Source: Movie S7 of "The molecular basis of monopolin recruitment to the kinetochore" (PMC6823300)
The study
The authors examine how the monopolin subunit Csm1 binds the kinetochore protein Dsn1, and test Dsn1 point mutants in budding yeast (Saccharomyces cerevisiae) meiosis by live imaging.

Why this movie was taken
It is a representative movie of the Box 3 mutant DSN1-S109A S110A, in which two conserved serines are replaced by alanine, which cannot be phosphorylated. Cells were put in sporulation medium for about 2 h before imaging. Cyan is heterozygous CEN5-GFP, marking the centromere of one of the two chromosome V homologs (one sister chromatid pair). Red is Mtw1-tdTomato, marking kinetochores; strains in this assay also carry Pds1-tdTomato, whose loss marks anaphase I onset. One field is shown, with three cells labelled A, B and C. Images are maximum-intensity projections of 8 z-slices with adjusted contrast; the paper gives 15 min intervals for this imaging. The clock starts at zero; later times and the scale bar (apparently 2 µm) are hard to read.

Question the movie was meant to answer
In each labelled cell, where do the CEN5-GFP foci go relative to the kinetochores as the cell proceeds through meiosis?

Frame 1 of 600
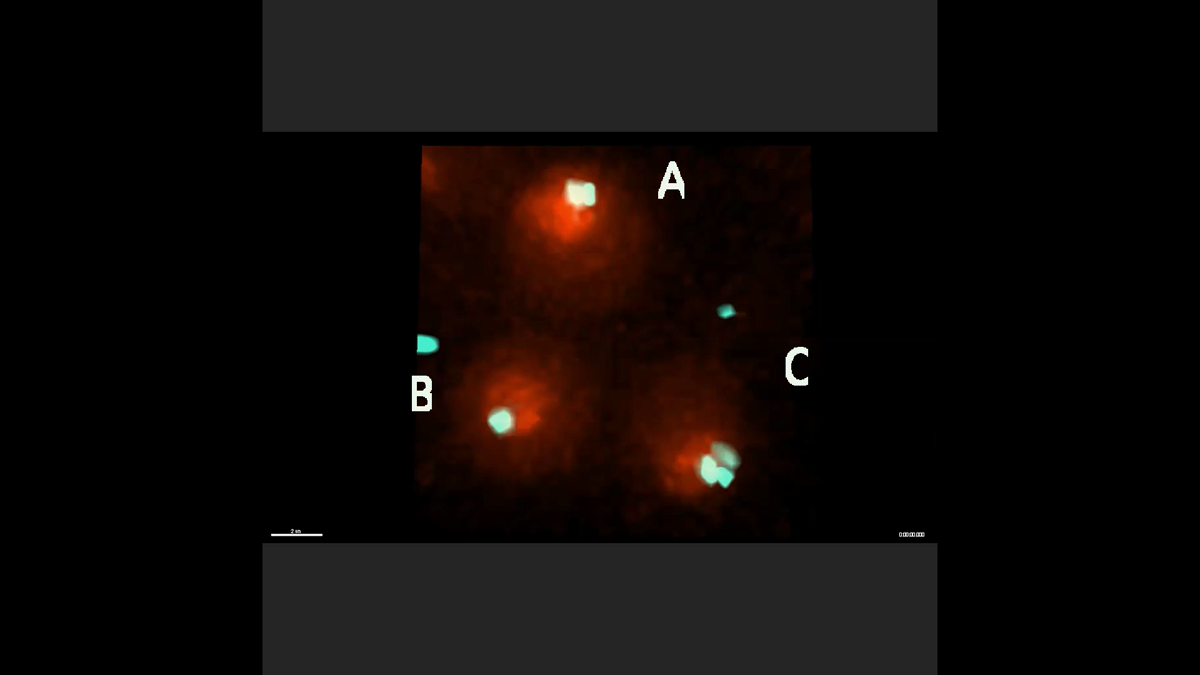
Each yeast cell is preparing to separate homologous chromosomes at meiosis I, when the two sister kinetochores of each homolog must attach to microtubules from the same pole. In budding yeast, monopolin does this: its Csm1 subunits bind Dsn1 in the kinetochore and clamp the sisters into one unit. Cohesin and crossovers hold homologs together until the securin Pds1 is destroyed, freeing separase to cleave cohesin. Here, Dsn1 cannot be phosphorylated at S109 and S110. If those phosphates help Csm1 bind, sisters may attach to opposite poles. Because only one homolog carries CEN5-GFP, the readout is simple: both sister foci going to one pole means mono-orientation, whereas one going to each pole means the sisters have split.

All three cells are probably still before anaphase I. Each has one compact area of diffuse tdTomato signal, most likely undegraded nuclear Pds1 with the Mtw1 kinetochores within or beside it, and no cell has two separated kinetochore masses. CEN5 lies at the edge of that area, as one focus in B and a tight, two-lobed signal in A. C has about three touching lobes, more than one sister pair should give, so projection or unrelated fluorescence may contribute. None of this yet reveals sister orientation.

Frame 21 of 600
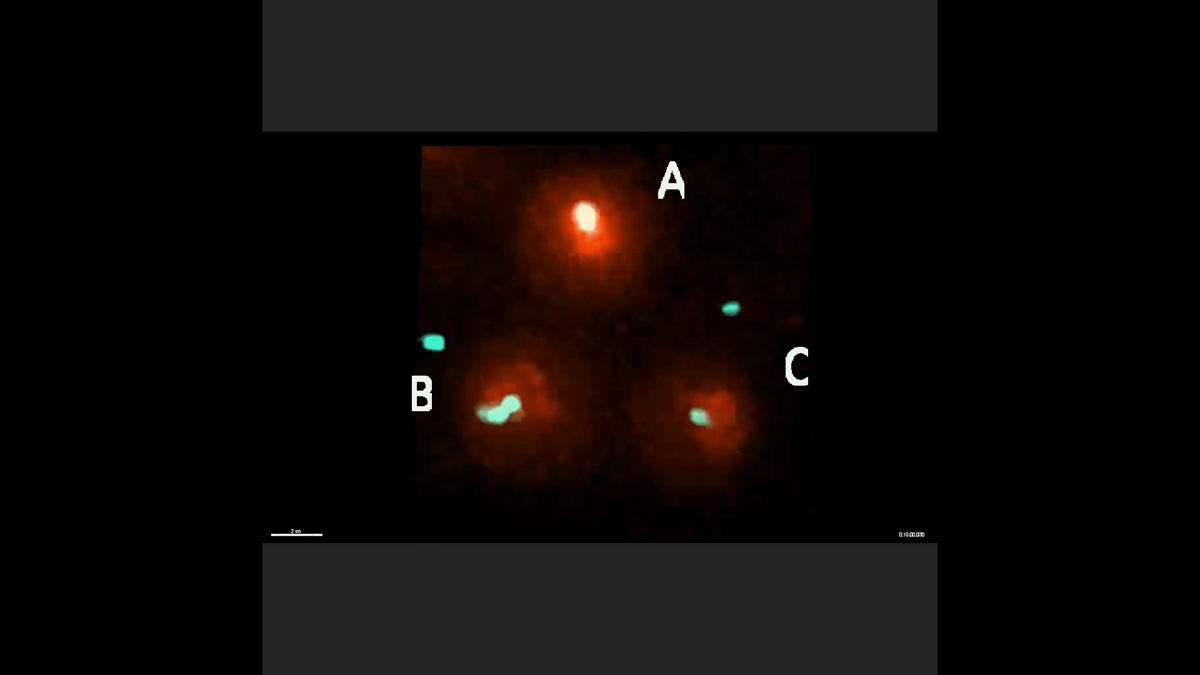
After about 15 min by the movie's clock, all three cells still appear to be held before anaphase I. Each keeps one tdTomato-filled nuclear area, so Pds1 has probably not been destroyed, and no kinetochore mass has split in two.

The centromeres are mobile within this state. In A, CEN5 has gone from two lobes to one focus that overlaps a tighter, brighter tdTomato core, as if kinetochores are gathering, perhaps on a short spindle. In C, the nuclear signal has shifted by roughly its own width and the three lobes are now one focus, so they did not mark stable sister separation. B has done the reverse, its single focus becoming a short chain of about three lobes. Because one sister pair should give at most two foci, the chain may be a centromere that moved while the z-slices were being taken; brief sister stretching is also possible. Sister orientation remains untested in all three.

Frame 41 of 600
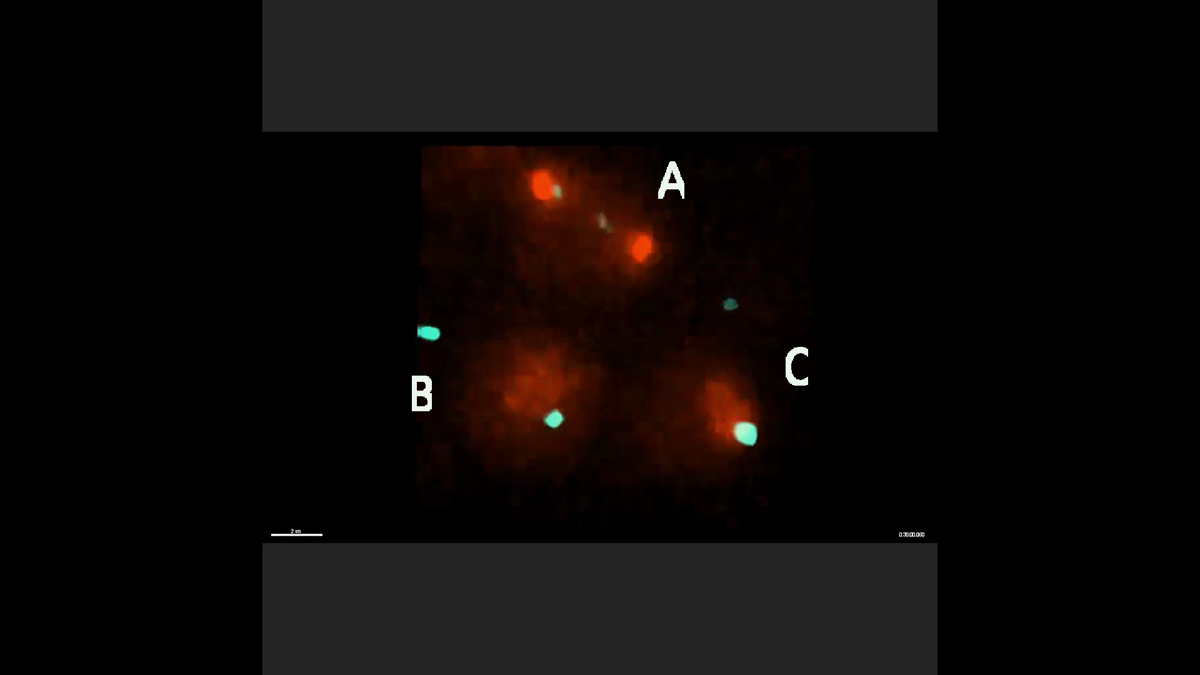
Cell A has entered anaphase I within this 15 min interval. Its compact tdTomato core has resolved into two Mtw1 kinetochore masses about 4 to 5 µm apart, and the diffuse nuclear haze has largely gone, as expected if Pds1 was destroyed and separase cut arm cohesin. The earlier tight core therefore fits a metaphase I spindle.

CEN5 in A is now two dimmer foci about 2 µm apart, one against one kinetochore mass and the other lagging between the masses, slightly nearer the opposite one. The sisters have split, suggesting that their kinetochores attached to opposite poles. Pericentromeric cohesin, known to be protected at meiosis I, may be holding the lagging sister back. A late move to the same pole is still possible.

B and C keep their diffuse nuclear signal, so they are probably still before anaphase I. B's chain is again one focus, so it was not lasting sister separation, and C's single focus has moved to another edge of its nucleus.

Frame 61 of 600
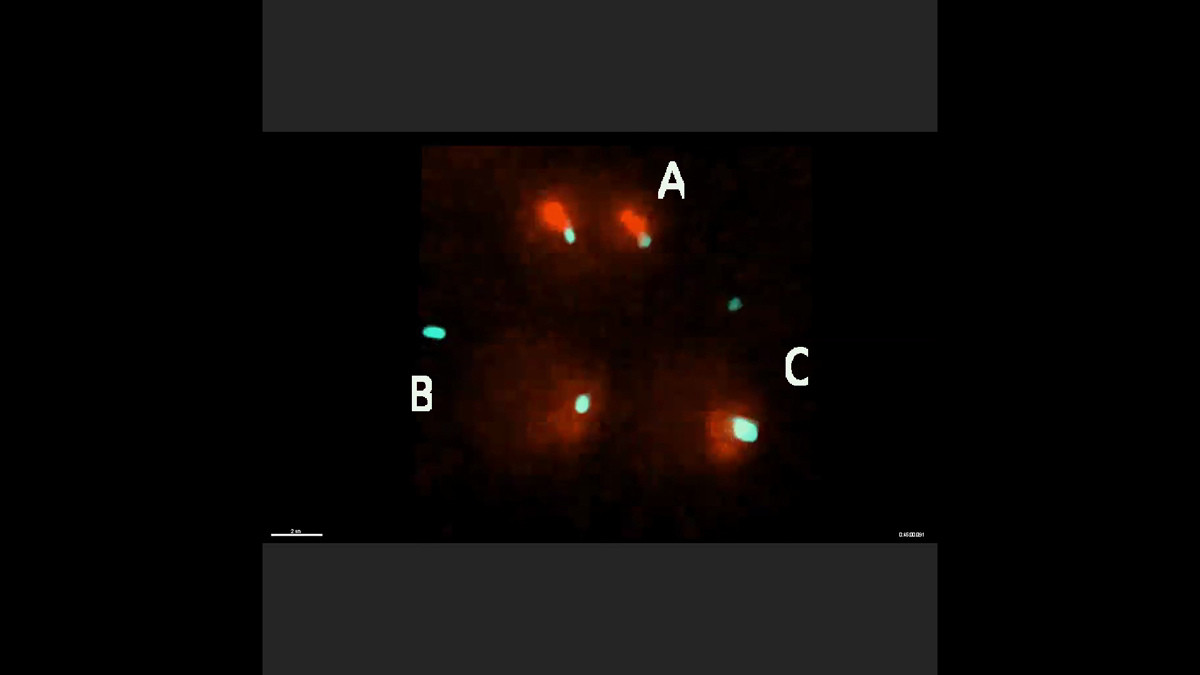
Cell A has now sent one CEN5 sister to each kinetochore mass, so its sisters have split at the first division. The focus that lagged between the masses is gone, and each Mtw1 mass has one CEN5 focus against it. This makes the late move to a shared pole, left open earlier, unlikely. Sister kinetochores therefore probably attached to opposite poles, as expected if monopolin failed to clamp them. The lagging sister's arrival suggests that any remaining pericentromeric linkage gave way or was stretched out.

The two masses have drawn together, from about 4.5 to 3 µm, and each has lengthened. The anaphase I spindle has probably broken down, and the elongation may mark kinetochores spreading on early meiosis II spindles, although neither mass has divided.

B and C still have one CEN5 focus and no paired kinetochore masses, so they are probably still before anaphase I. B's nuclear haze has shifted and looks weaker, but without kinetochore separation this is not evidence of Pds1 loss.

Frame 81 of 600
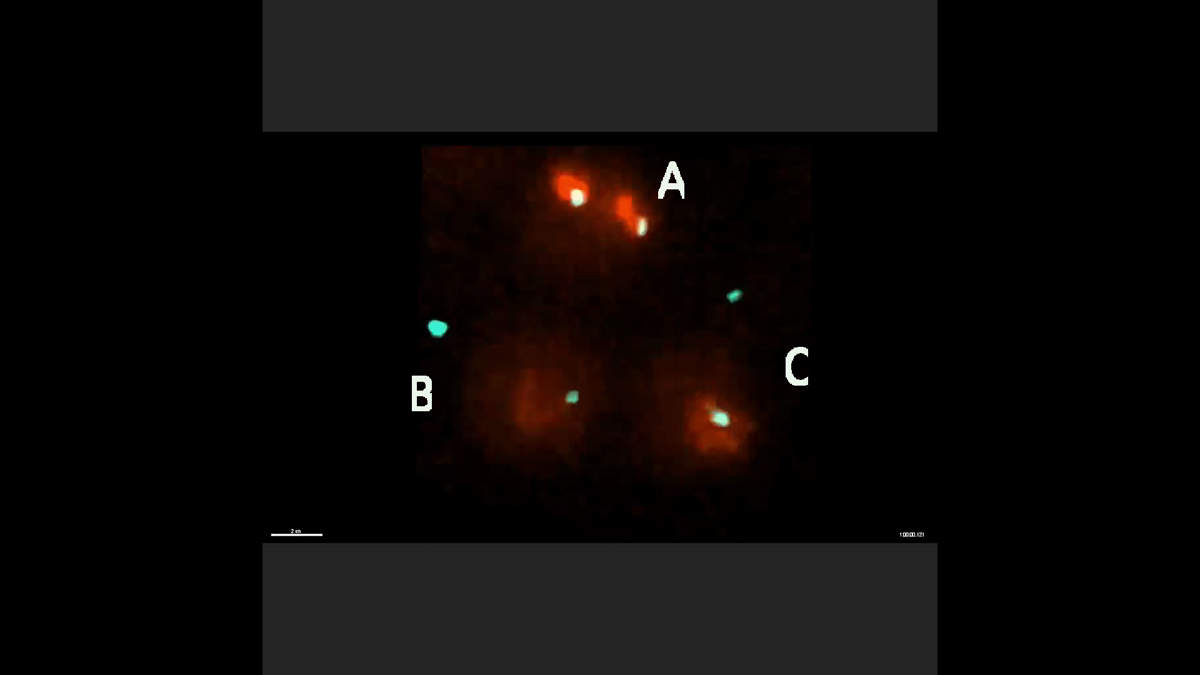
Cell A keeps its two CEN5 sisters apart, which makes the meiosis I split look stable. At about 1 h each Mtw1 mass still carries one CEN5 focus, now overlapping it more closely, so neither sister has returned to its partner. The masses have drawn closer again, from about 3 to 2.4 µm, which fits nuclei relaxing after anaphase I spindle breakdown, though rotation of the pair in depth would also shorten the projected distance.

One of A's masses now narrows between a main kinetochore cluster and a smaller end bearing CEN5, while the other has become more compact. The narrowing could be kinetochores stretching on a meiosis II spindle, but neither mass has clearly divided, so anaphase II has not been shown.

B and C each retain one CEN5 focus and diffuse nuclear tdTomato, without paired kinetochore masses. Both are probably still before anaphase I, with sister orientation untested. B's haze is broader and fainter and its focus dimmer, which may simply reflect movement out of focus.

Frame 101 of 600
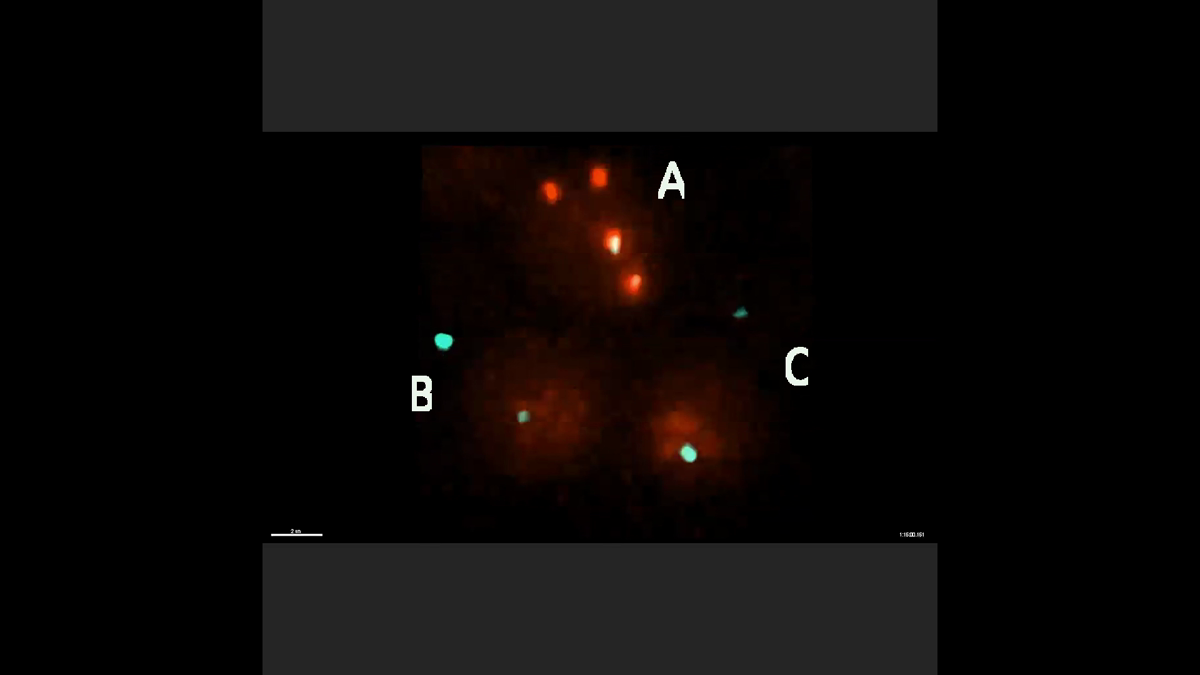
Cell A has gone through anaphase II. By about 1 h 15 min its two Mtw1 masses have become four compact ones, so the kinetochores have divided again. Two of the four carry one CEN5 focus each. This matches a split at meiosis I, where each nucleus received one labelled sister and meiosis II could only send it to one pole.

The two CEN5-bearing masses are neighbours, about 1.8 µm apart, and this frame alone could suggest that they share a spindle, as sisters that stayed together at meiosis I would. The earlier frames argue against this: each first-division mass already had its own CEN5, displaced to the same side. Two roughly parallel spindles, each with one labelled pole, probably explain the pattern. The narrowing at 1 h was probably early separation on one of them.

B and C remain probably before anaphase I, with one nuclear tdTomato area each. Their single CEN5 foci have moved nearly 2 µm, so the centromeres are still mobile and sister orientation is untested.

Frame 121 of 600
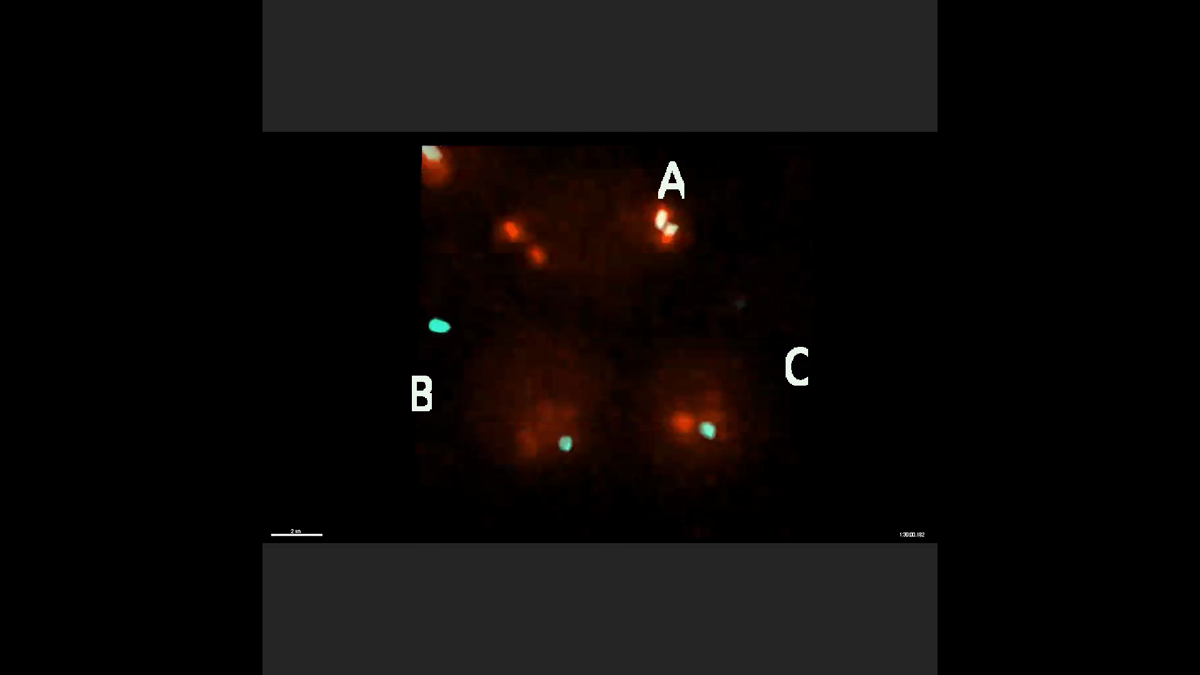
Cell A's four meiotic products have moved into two widely separated pairs by about 1 h 30 min. The two kinetochore masses without CEN5 are about 1.4 µm apart, the two carrying CEN5 nearly touch, and the pairs lie 5 to 6 µm apart. Roughly parallel anaphase II spindles that have lengthened would produce this, bringing one end of each close together with the labelled sister at the same end. The layout alone would also fit two short spindles, one holding both sisters after co-segregation at meiosis I. The case for a meiosis I split therefore rests on the earlier frames, where each mass carried its own CEN5. The labelled kinetochore mass now at the field edge probably belongs to a neighbour, since A already has four.

C's tdTomato has tightened into a brighter core about 1 µm from its single CEN5 focus, much as A's did before anaphase I, so its kinetochores may be gathering on a spindle. B remains diffuse with one mobile CEN5 focus, so neither cell has yet tested sister orientation.

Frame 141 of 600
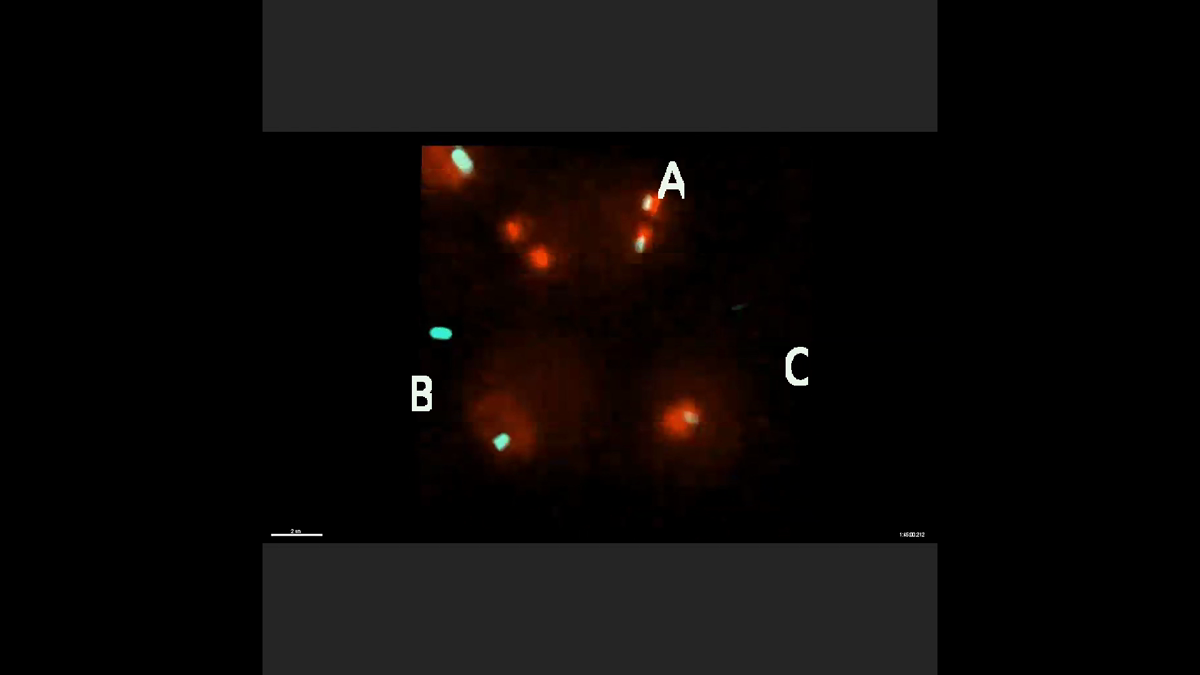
Cell A's four meiotic products now lie apart, with one CEN5 sister on each of two, by about 1 h 45 min. The CEN5-bearing Mtw1 masses that nearly touched are about 1.2 µm apart, while the unlabelled pair stays near 1.5 µm. The pairs have drawn in from roughly 5.5 to under 5 µm, so the anaphase II spindles have probably broken down and the nuclei are relaxing, perhaps ahead of spore packaging, though tilt in depth could contribute.

C looks closer to anaphase I. Its tdTomato core is larger and brighter, and its single CEN5 focus has come in from about 1 µm away to overlap the core's edge, as A's did before dividing. Chromosome V has probably joined the clustered kinetochores on a metaphase I spindle, but no split has occurred.

B again shows a rounded, tdTomato-filled nucleus with one CEN5 focus at its edge, over 2 µm from its last position. The return of a clear nuclear signal supports reading the earlier fading as movement rather than Pds1 loss.

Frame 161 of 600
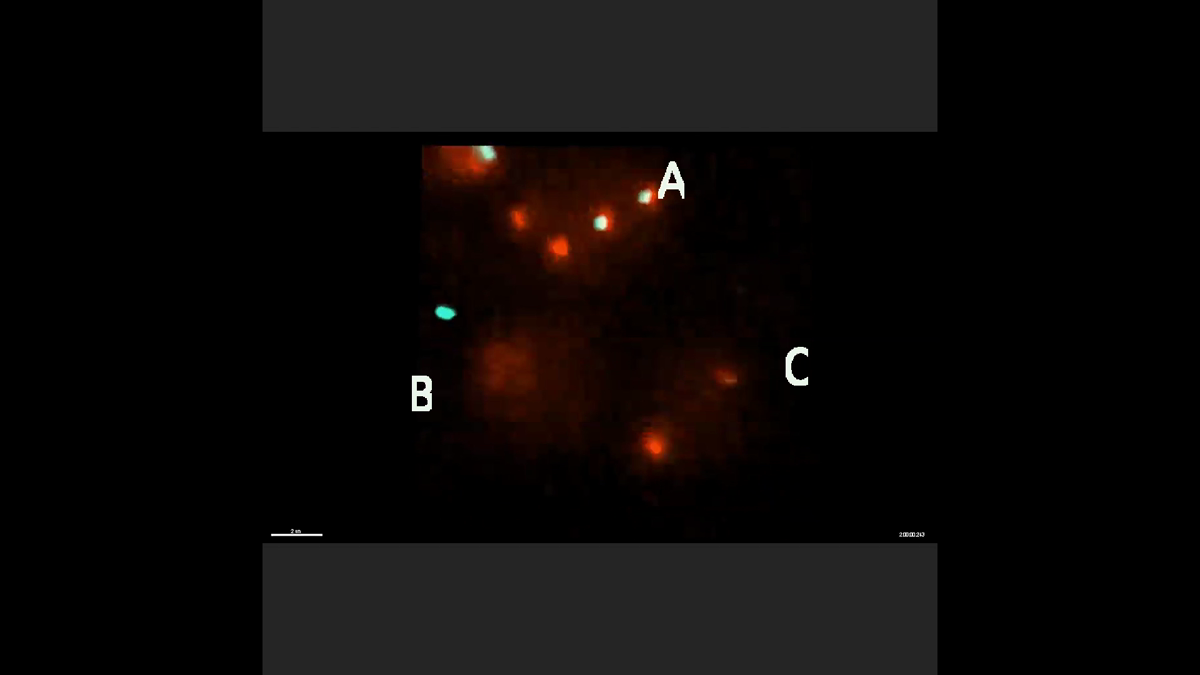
Cell C has entered anaphase I by about 2 h. Its tdTomato core has resolved into two Mtw1 kinetochore masses nearly 4 µm apart, and the nuclear haze has largely gone, as expected once Pds1 is destroyed and separase is freed. This supports reading the earlier bright core as a metaphase I spindle. Sister orientation in C still cannot be scored: CEN5 is at most a faint sliver against the dimmer mass, with no clear focus on the other. The labelled centromeres are probably at the edge of the imaged depth, which could also explain the unequal kinetochore brightness.

Cell A's four products are now almost evenly spaced, about 2 µm apart, with one CEN5 sister still on each of two. The original pairs have relaxed toward each other, consistent with completed meiosis II.

B keeps a diffuse nucleus, so it is probably still before anaphase I, but it shows no CEN5 focus. The bright focus over 3 µm away was already present alongside B's own, so it is probably not B's centromere.

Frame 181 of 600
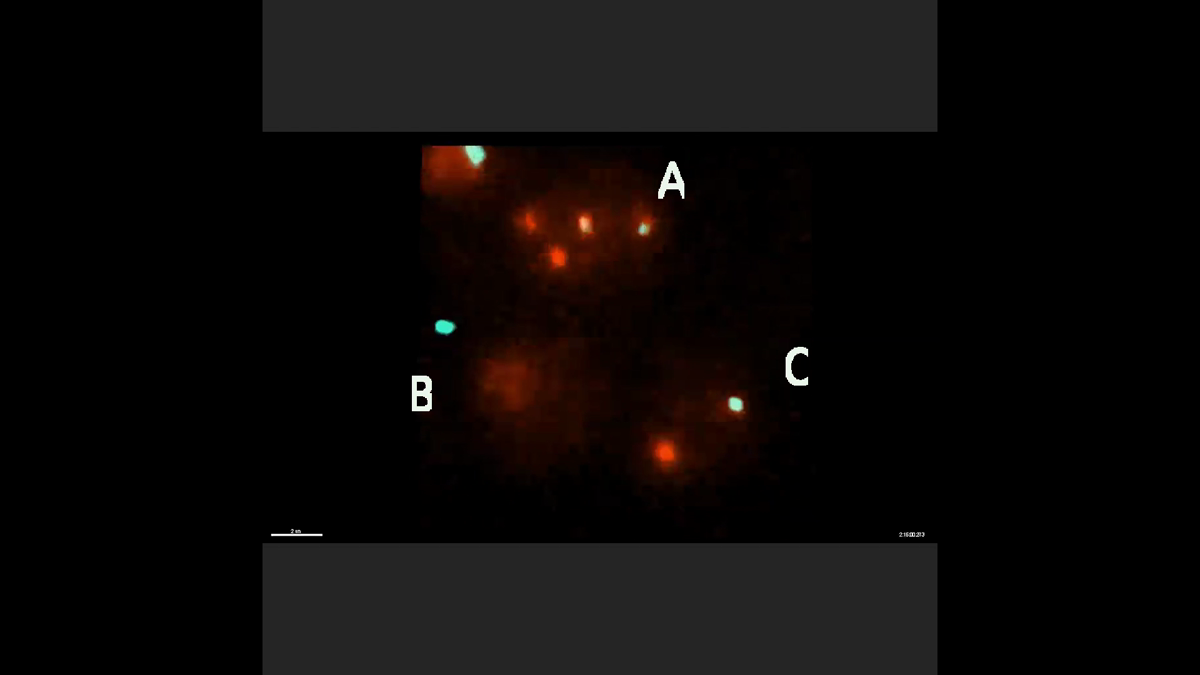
Cell C has probably kept its labelled sisters together at meiosis I, unlike A. By about 2 h 15 min a bright CEN5 focus sits on the dimmer Mtw1 kinetochore mass, where only a faint sliver was visible before, while the brighter mass has none. Both sister kinetochores therefore probably attached to the same pole, which would mean that losing the two phosphorylatable serines does not abolish mono-orientation in every cell. The reading is provisional: one focus cannot be resolved into two sisters, and the other could lie outside the imaged depth. C's masses have closed from nearly 4 to about 3.3 µm, perhaps as the anaphase I spindle begins to disassemble.

Cell A's four products keep CEN5 on the same two masses; their small shifts and dimmer foci add nothing to its meiosis I split.

B retains a diffuse nucleus without its own CEN5 focus, so it is probably still before anaphase I and cannot be scored.

